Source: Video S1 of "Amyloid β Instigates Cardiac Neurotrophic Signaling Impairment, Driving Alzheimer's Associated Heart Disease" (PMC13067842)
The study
The authors examine hearts of Tg2576 mice (a cerebral amyloidosis model), post-mortem human heart tissue, and cultured human cells exposed to amyloid β oligomers, asking whether amyloid β affects heart function, innervation and neurotrophic factors such as BDNF.

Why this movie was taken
It documents the human induced pluripotent stem cell-derived cardiomyocytes (commercial iCell Cardiomyocytes2 line, one healthy female donor) used in the culture experiments. Cells were plated on gelatin in 12-well plates, about 210,000 per well, and used 5-7 days after plating. Single panel, greyscale transmitted light; no fluorescent marker is described for this movie. The small red dots in some frames are not explained. Scale bar 125 µm. Frame interval, real duration and exact day are not stated; no clock is printed. The paper cites the movie when describing culture condition before experiments, so the cells are probably untreated, but this is not stated outright.

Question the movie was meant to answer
What is the condition of the plated cells, and what movement, if any, do they show?

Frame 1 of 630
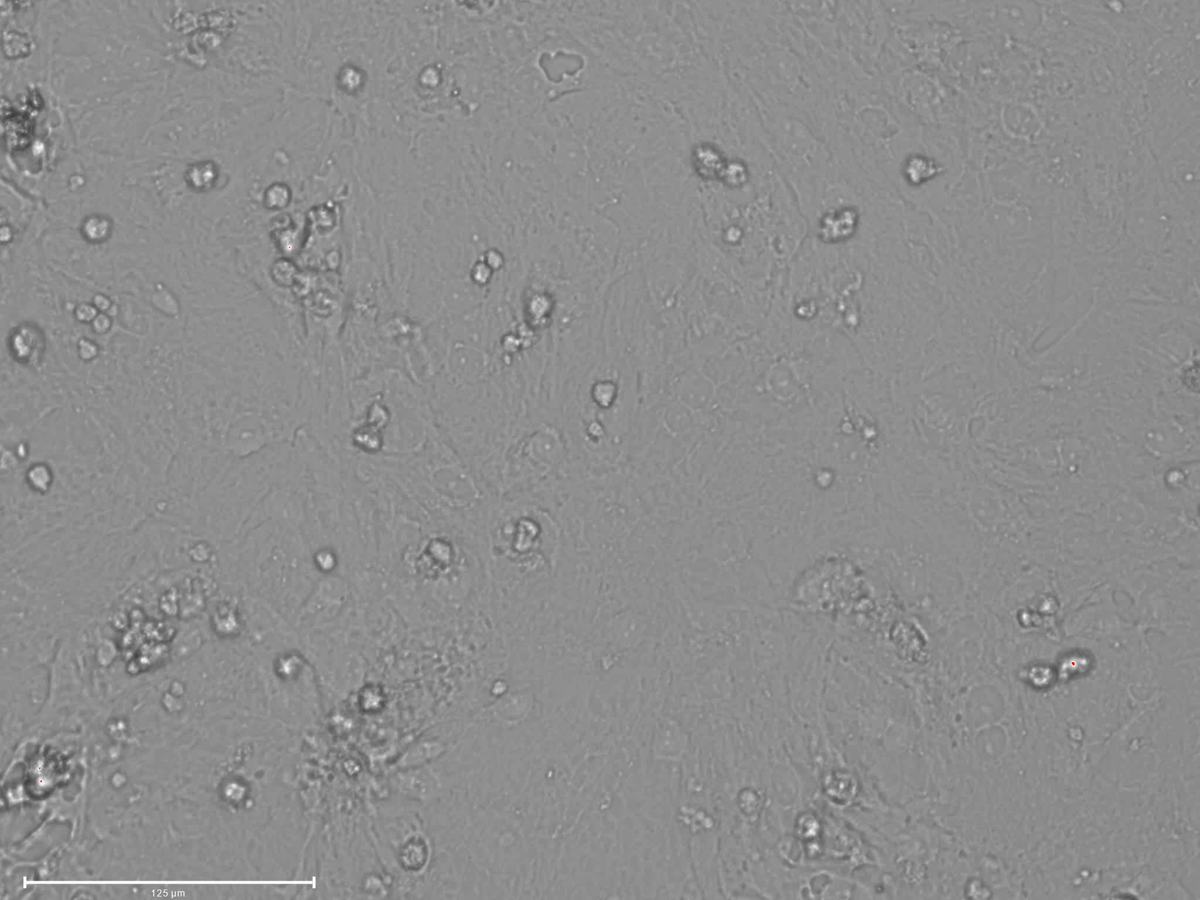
These human iPSC-derived cardiomyocytes have spread into a nearly continuous, very thin sheet on gelatin, the state in which such cells can work as a coupled muscle. Their outlines are faint because flat, unstained cells barely bend transmitted light, but fine streaks and oval, nucleus-like contours run through most of the layer.

In cardiomyocytes generally, a membrane action potential opens L-type calcium channels, the entering calcium triggers release from the sarcoplasmic reticulum, and myosin pulls on actin until calcium is pumped back. iPSC-derived cells are immature enough to fire spontaneously, and gap junctions pass each impulse to neighbours, so a healthy sheet usually twitches rhythmically and together. The study needs cells in that condition before asking what amyloid β oligomers do to them, and the movie tests whether they contract.

On top of the sheet sit rounded, refractile bodies roughly 10–15 µm across, singly and in clumps, some of them granular. They are probably cells that died or never attached after thawing, which is common in these cultures, although loosely attached living cells look similar without a viability dye. Beating cannot be judged from one still; if the sheet contracts, clumps anchored to it should be tugged along and make good markers.

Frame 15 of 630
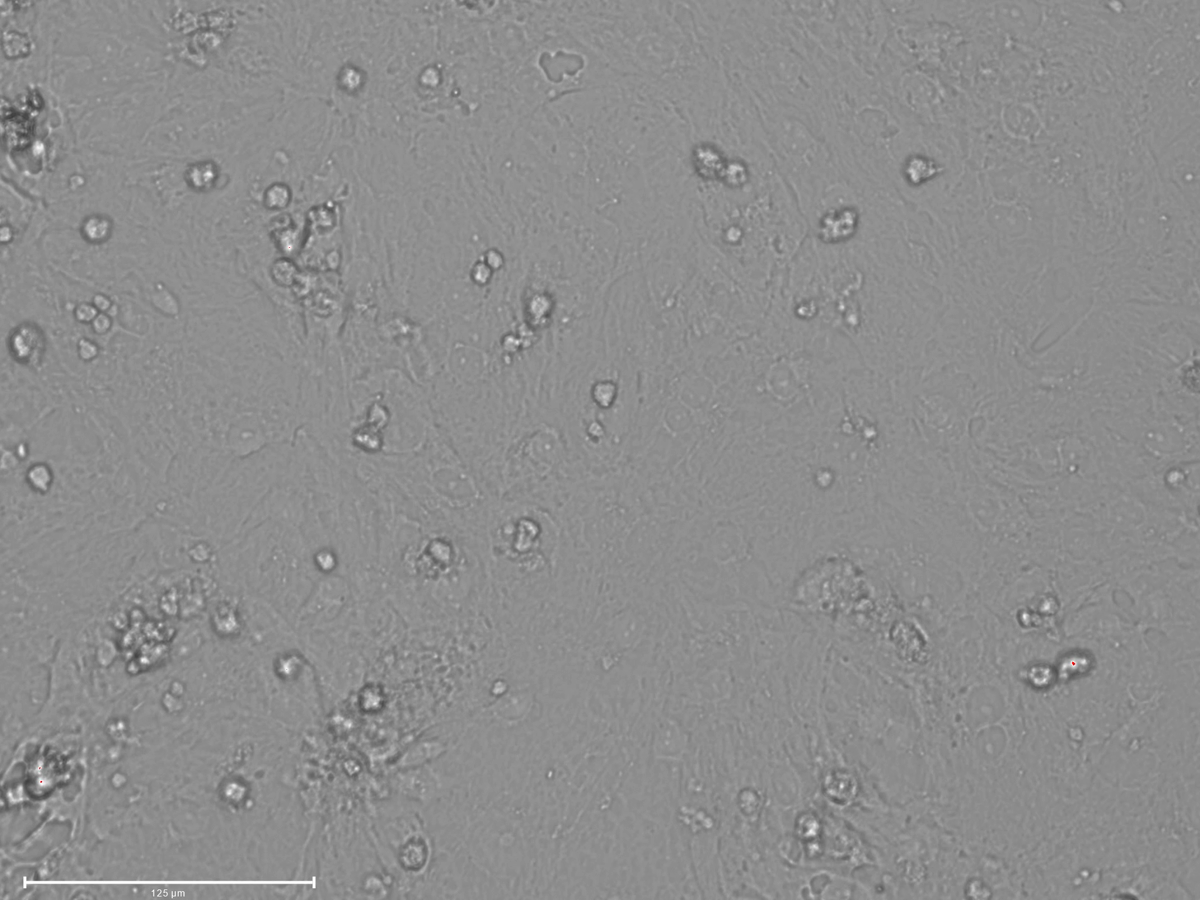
The sheet stays mechanically quiet over these first frames: the clumps, the single rounded bodies and the fine streaks between them all keep their positions, and no part of the layer shortens or is pulled toward a neighbour. A slight change in texture within the dark clump at the margin is too small to count as a contraction.

This stillness does not show that the cells cannot beat. Between beats, cardiomyocytes rest with cytosolic calcium low and few myosin heads pulling on actin, while their pacemaker currents slowly bring the membrane back to threshold. iPSC-derived cardiomyocytes commonly beat about once every one to two seconds, so if the movie plays near real time, fourteen frame steps could fall entirely within one such pause. The frame interval is not given, so a quiescent or weakly contracting culture remains equally possible. The unmoved clumps now give a resting baseline against which any later twitch can be judged.

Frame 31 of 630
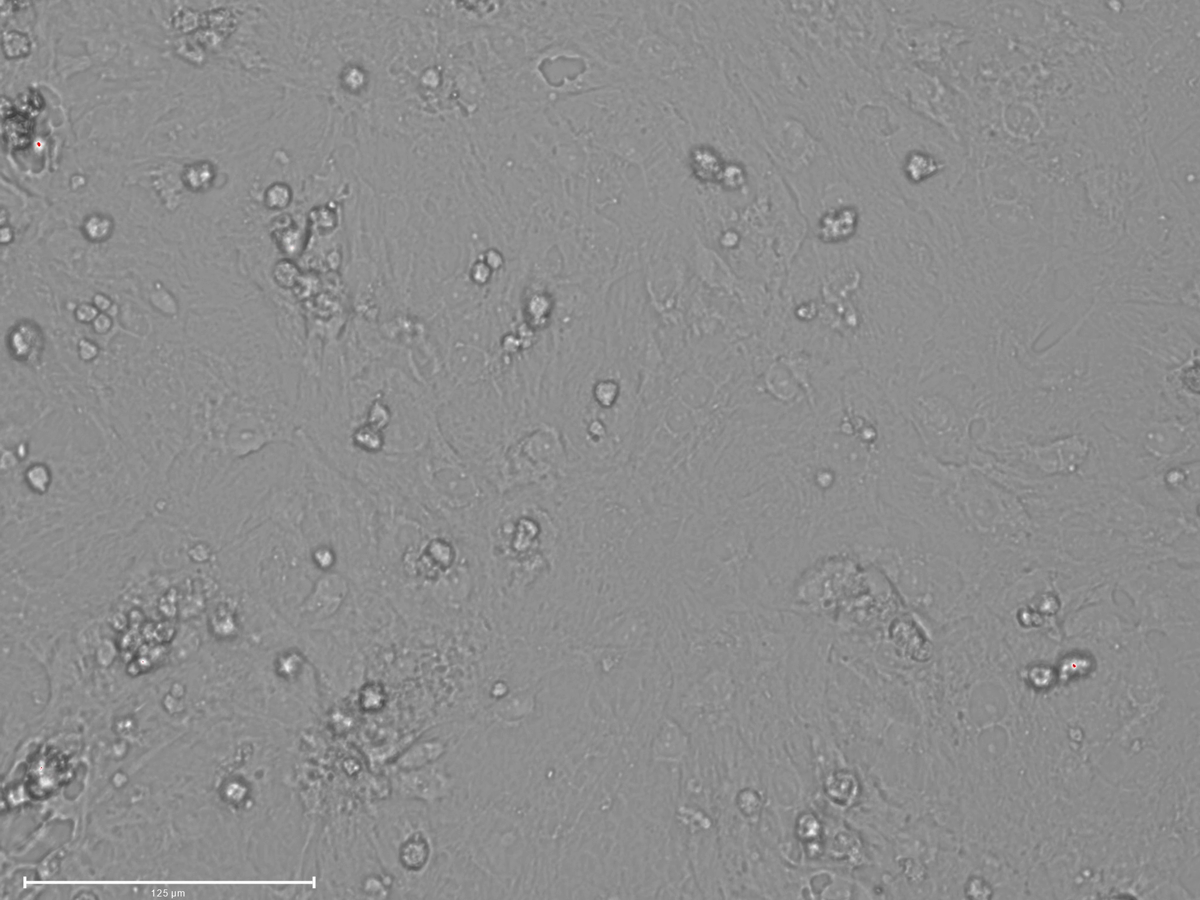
The sheet now contracts, which makes the earlier stillness a rest before a beat rather than quiescence. It is unchanged through about frame 20, reaches most of its shortening by frame 25 and stays shortened at frame 31. A small doublet beside the lower dark marginal clump is pulled about 3.5 µm away from that clump, several other rounded bodies ride 1–1.5 µm in differing directions, and some barely move. Stage drift or refocusing would not produce such a pattern, but unequal local pulling within a connected layer would.

Previously faint cells also gain clear contours, especially on the side away from the dark marginal clumps and around the upper one. Their volume is nearly constant, so shortening probably thickens and wrinkles them, bending more light. The near-simultaneous start in distant areas fits an impulse spreading through gap junctions, though no voltage or calcium was measured. In sheets of this commercial line, paced impulses travel about 0.2 m/s (PMC7511828), fast enough to cross this half-millimetre field in a few milliseconds. The sustained shortening suggests calcium has not yet been cleared enough for relaxation. One contraction cannot establish rhythm.

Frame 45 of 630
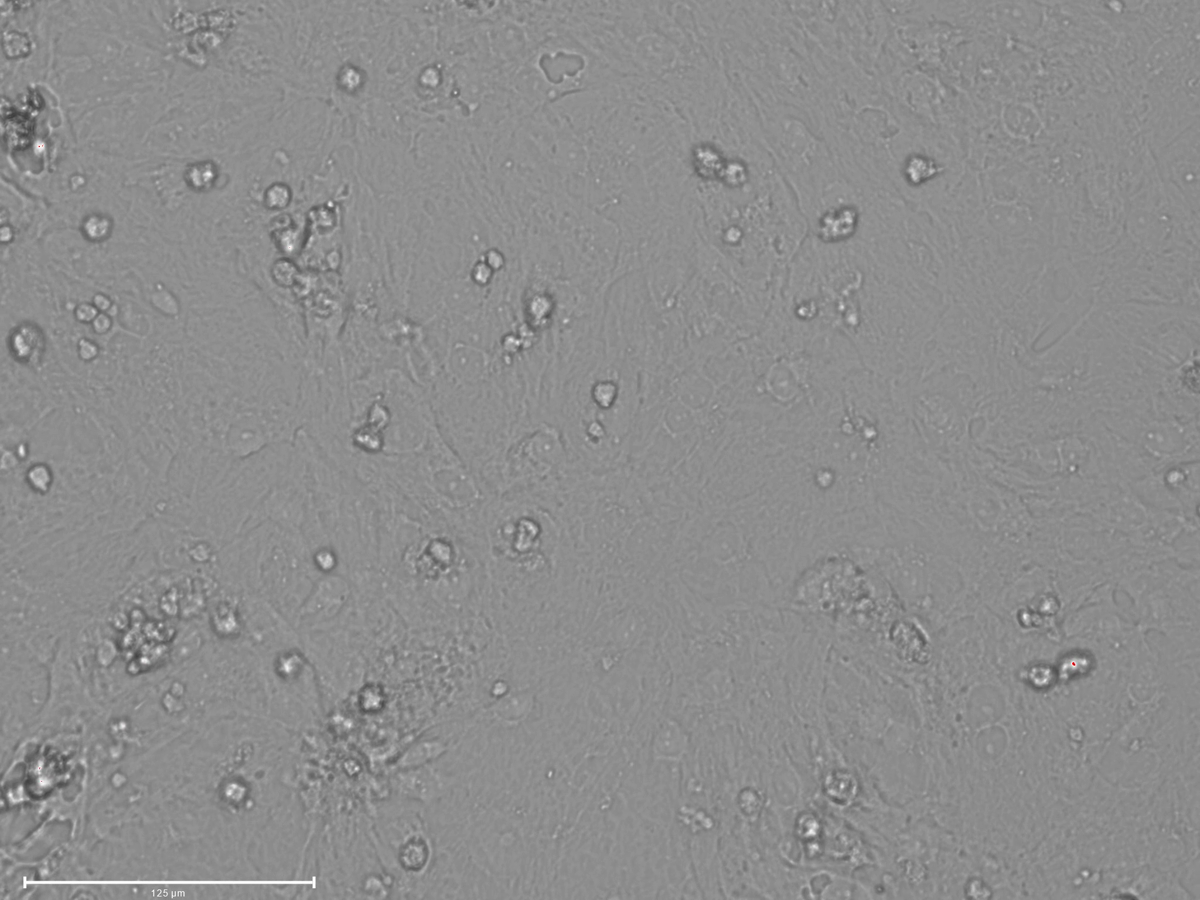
The sheet relaxes, showing that its first contraction is reversible. It stays shortened until about frame 38, half the shortening is gone by about frame 43, and a little remains at frame 45. The doublet beside the lower dark marginal clump has by then travelled back about 2.6 of its 3.5 µm, and other bodies return by up to 1.3 µm, each opposite to the way it was pulled. The cell contours that had sharpened, especially on the side away from the clumps, fade as the cells probably flatten.

In cardiomyocytes, relaxation follows when SERCA returns calcium to the sarcoplasmic reticulum and the sodium-calcium exchanger expels the rest, so myosin releases actin. Stretched titin, the cytoskeleton and gelatin adhesions probably help the cells recoil. Release is slower than the onset, as expected if calcium removal limits it. Other iPSC-derived cardiomyocytes have working SERCA (PMC3069979) but use their sarcoplasmic reticulum stores poorly (PMC9504605), so slow removal is plausible, though calcium is not measured here.

This reversibility argues against detachment or permanent contracture. No second contraction has begun, so rhythm remains unknown.

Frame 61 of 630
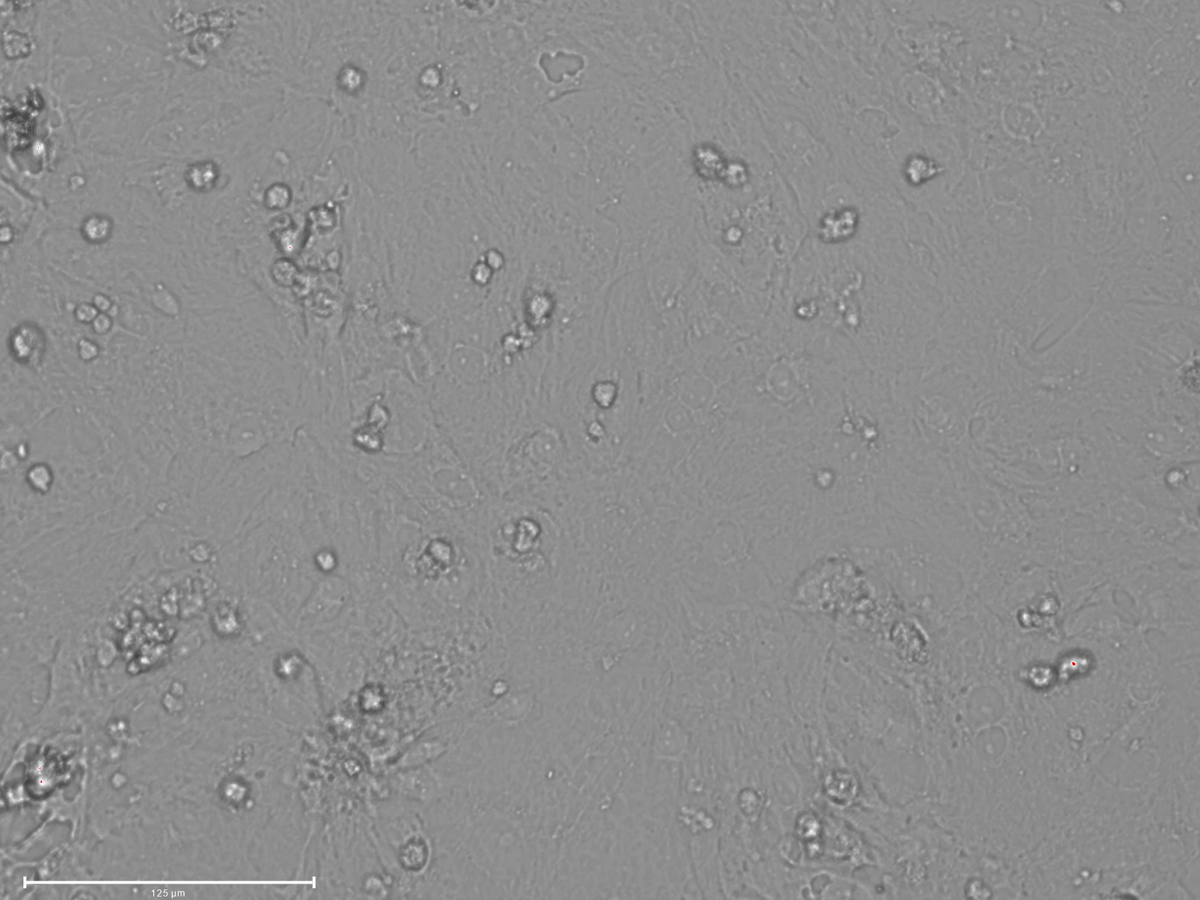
The sheet finishes relaxing and then rests. After the fast release, several sites creep back over a slower tail: between frames 45 and 61 the bright body beside the upper dark marginal clump, a single body near it and the doublet beside the lower clump each recover about 0.6 µm, and a body on the far side about 0.4 µm, while most others move less than 0.3 µm. In sheets of this same commercial line, relaxation likewise has a fast and a slow phase, and the slow one has been linked to calcium extrusion by the sodium-calcium exchanger (PMC7511828). Passive creep of stretched cells and adhesions could look the same here.

No second contraction is evident through frame 61. Since the first began soon after frame 20, the next must start at least about 38 frames later. In cardiomyocytes, such a pause lets sodium and calcium channels recover from inactivation and the sarcoplasmic reticulum reload, while inward pacemaker currents probably bring spontaneously active cells back toward threshold. Neither voltage nor calcium is recorded, and without a frame interval the pause cannot become a rate.

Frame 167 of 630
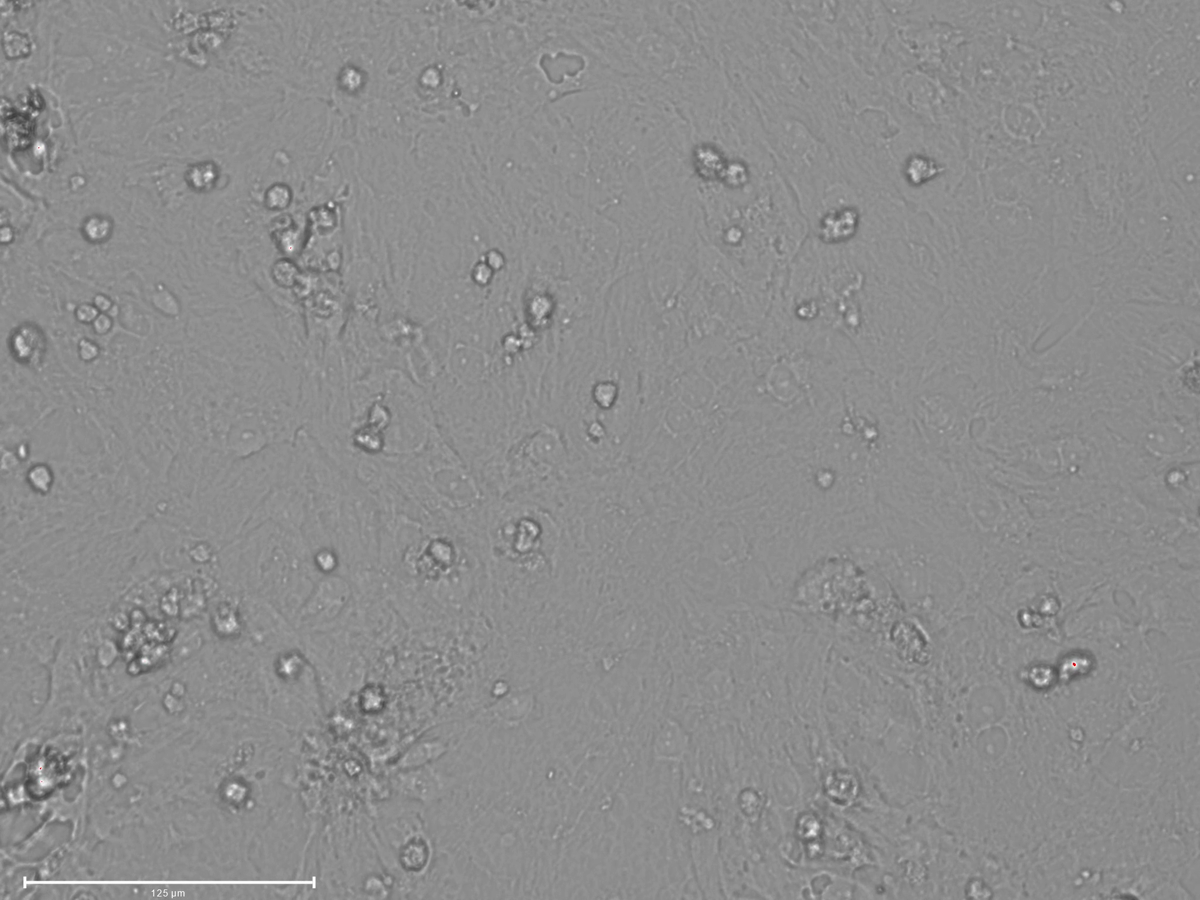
The sheet contracts twice more and returns each time to the same resting shape, so it beats repeatedly rather than having twitched once. The second beat starts near frame 80 and the third near frame 140. Each time contours sharpen in the same far regions, and the doublet beside the lower dark marginal clump is pulled about 3.2–3.4 µm away from it. In the third beat the doublet is fully displaced by frame 149, starts back by 159 and lies within about 0.5 µm of rest at 167. That matching course suggests each impulse triggers a similar calcium release and clearance, and the return suggests adhesions hold.

The three onsets, near frames 22, 80 and 140, lie about 60 frames apart, the first sign of a rhythm. A steady pacemaker is the likeliest cause: cultures of this commercial line contain both spontaneously beating and quiescent cells (PMC8699770), and gap junctions would let the former drive the latter.

By frame 167 most of the layer has relaxed and only the slow tail remains, shared by the upper clump's bright body and the doublet.

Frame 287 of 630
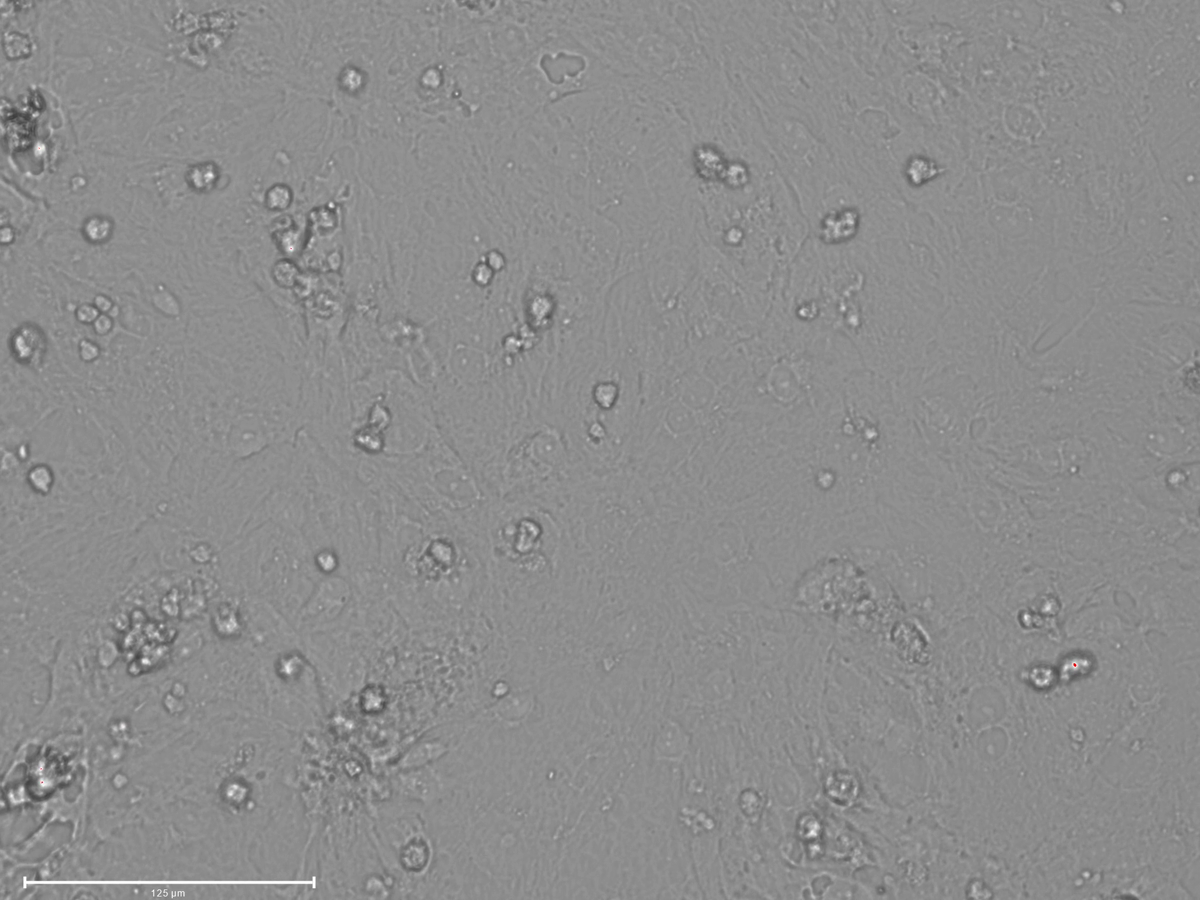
The sheet keeps contracting with nearly the same strength and timing, so its electrical trigger, calcium handling and attachments look stable over this interval. It beats near frame 200, is finishing that relaxation by about 227, rests until about 257, beats again near 259 and has largely relaxed by frame 287. In both beats the doublet beside the lower dark marginal clump is pulled about 3.2 µm away from it; in the second it is part-way back at frame 279. Resting bodies and cell outlines scarcely change between beats, giving no sign of progressive detachment, rounding up or lasting contracture.

Five onsets now fall about 60 frames apart, as expected if a steady pacemaker, probably spontaneous depolarization in some of the cells, paces the layer. Half of the shortening is present for about 21 frames of each cycle, leaving the rest for calcium to be removed and stores to reload. Repeatable contractions show working muscle, though not that every cell is viable or electrically mature.

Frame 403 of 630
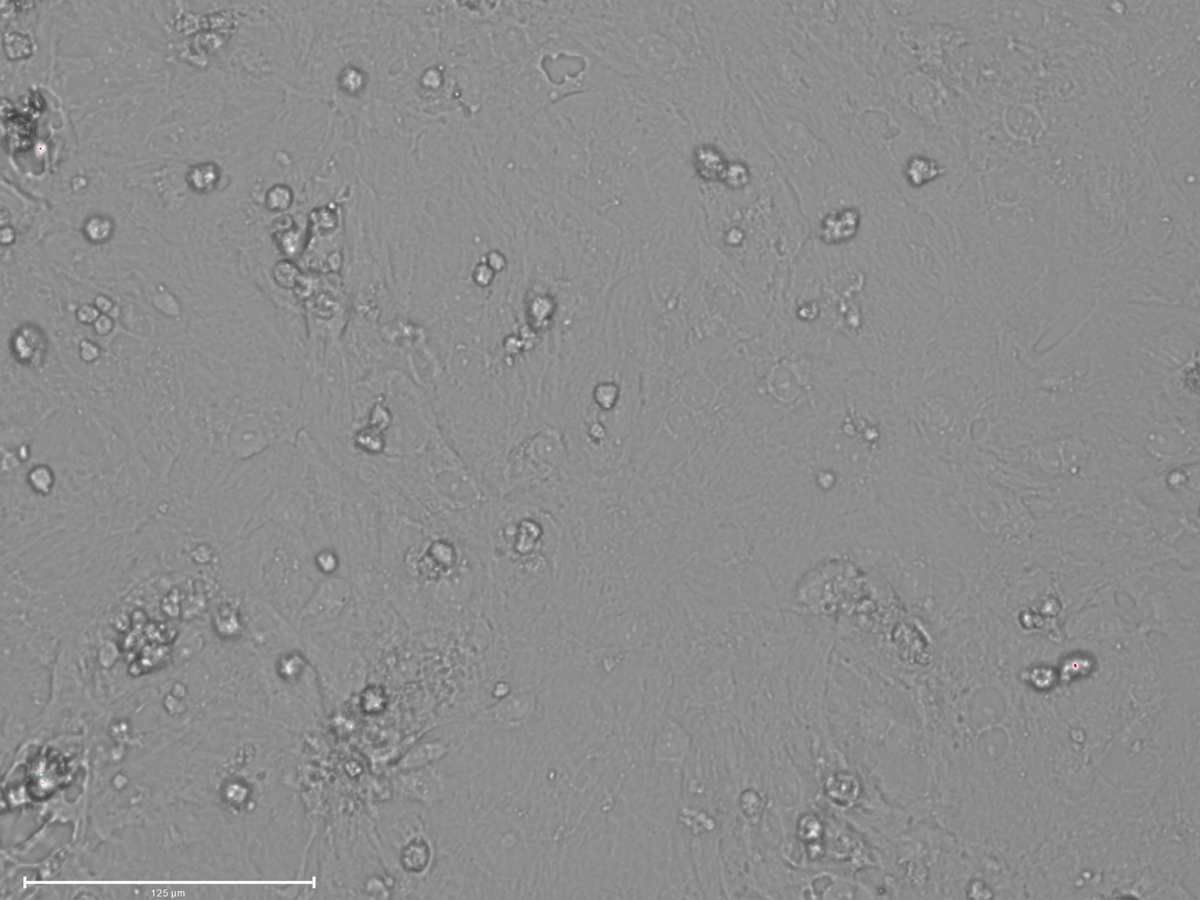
The cardiomyocyte sheet has kept its rhythm, strength and resting shape. It beats near frame 318, relaxes, rests through about 375 and beats again near 379. The doublet beside the lower dark marginal clump is pulled about 3.2 µm each time; in the second beat it is fully displaced by frame 388, held there at 395, and within about 0.6 µm of rest by 403. Seven onsets about 60 frames apart suggest one dominant pacemaker, probably spontaneous depolarization of some cells captured by the whole layer through gap junctions, though voltage is not recorded.

Between frames 287 and 403 the whole field slides together by about 0.3 µm, which is stage drift rather than the muscle pulling. Apart from that, and a little unfinished recoil beside the upper marginal clump, the rounded bodies and cell outlines match, so the contractions are neither peeling the sheet from the gelatin nor leaving lasting shortening. Calcium handling and ATP supply probably keep up at this pace.

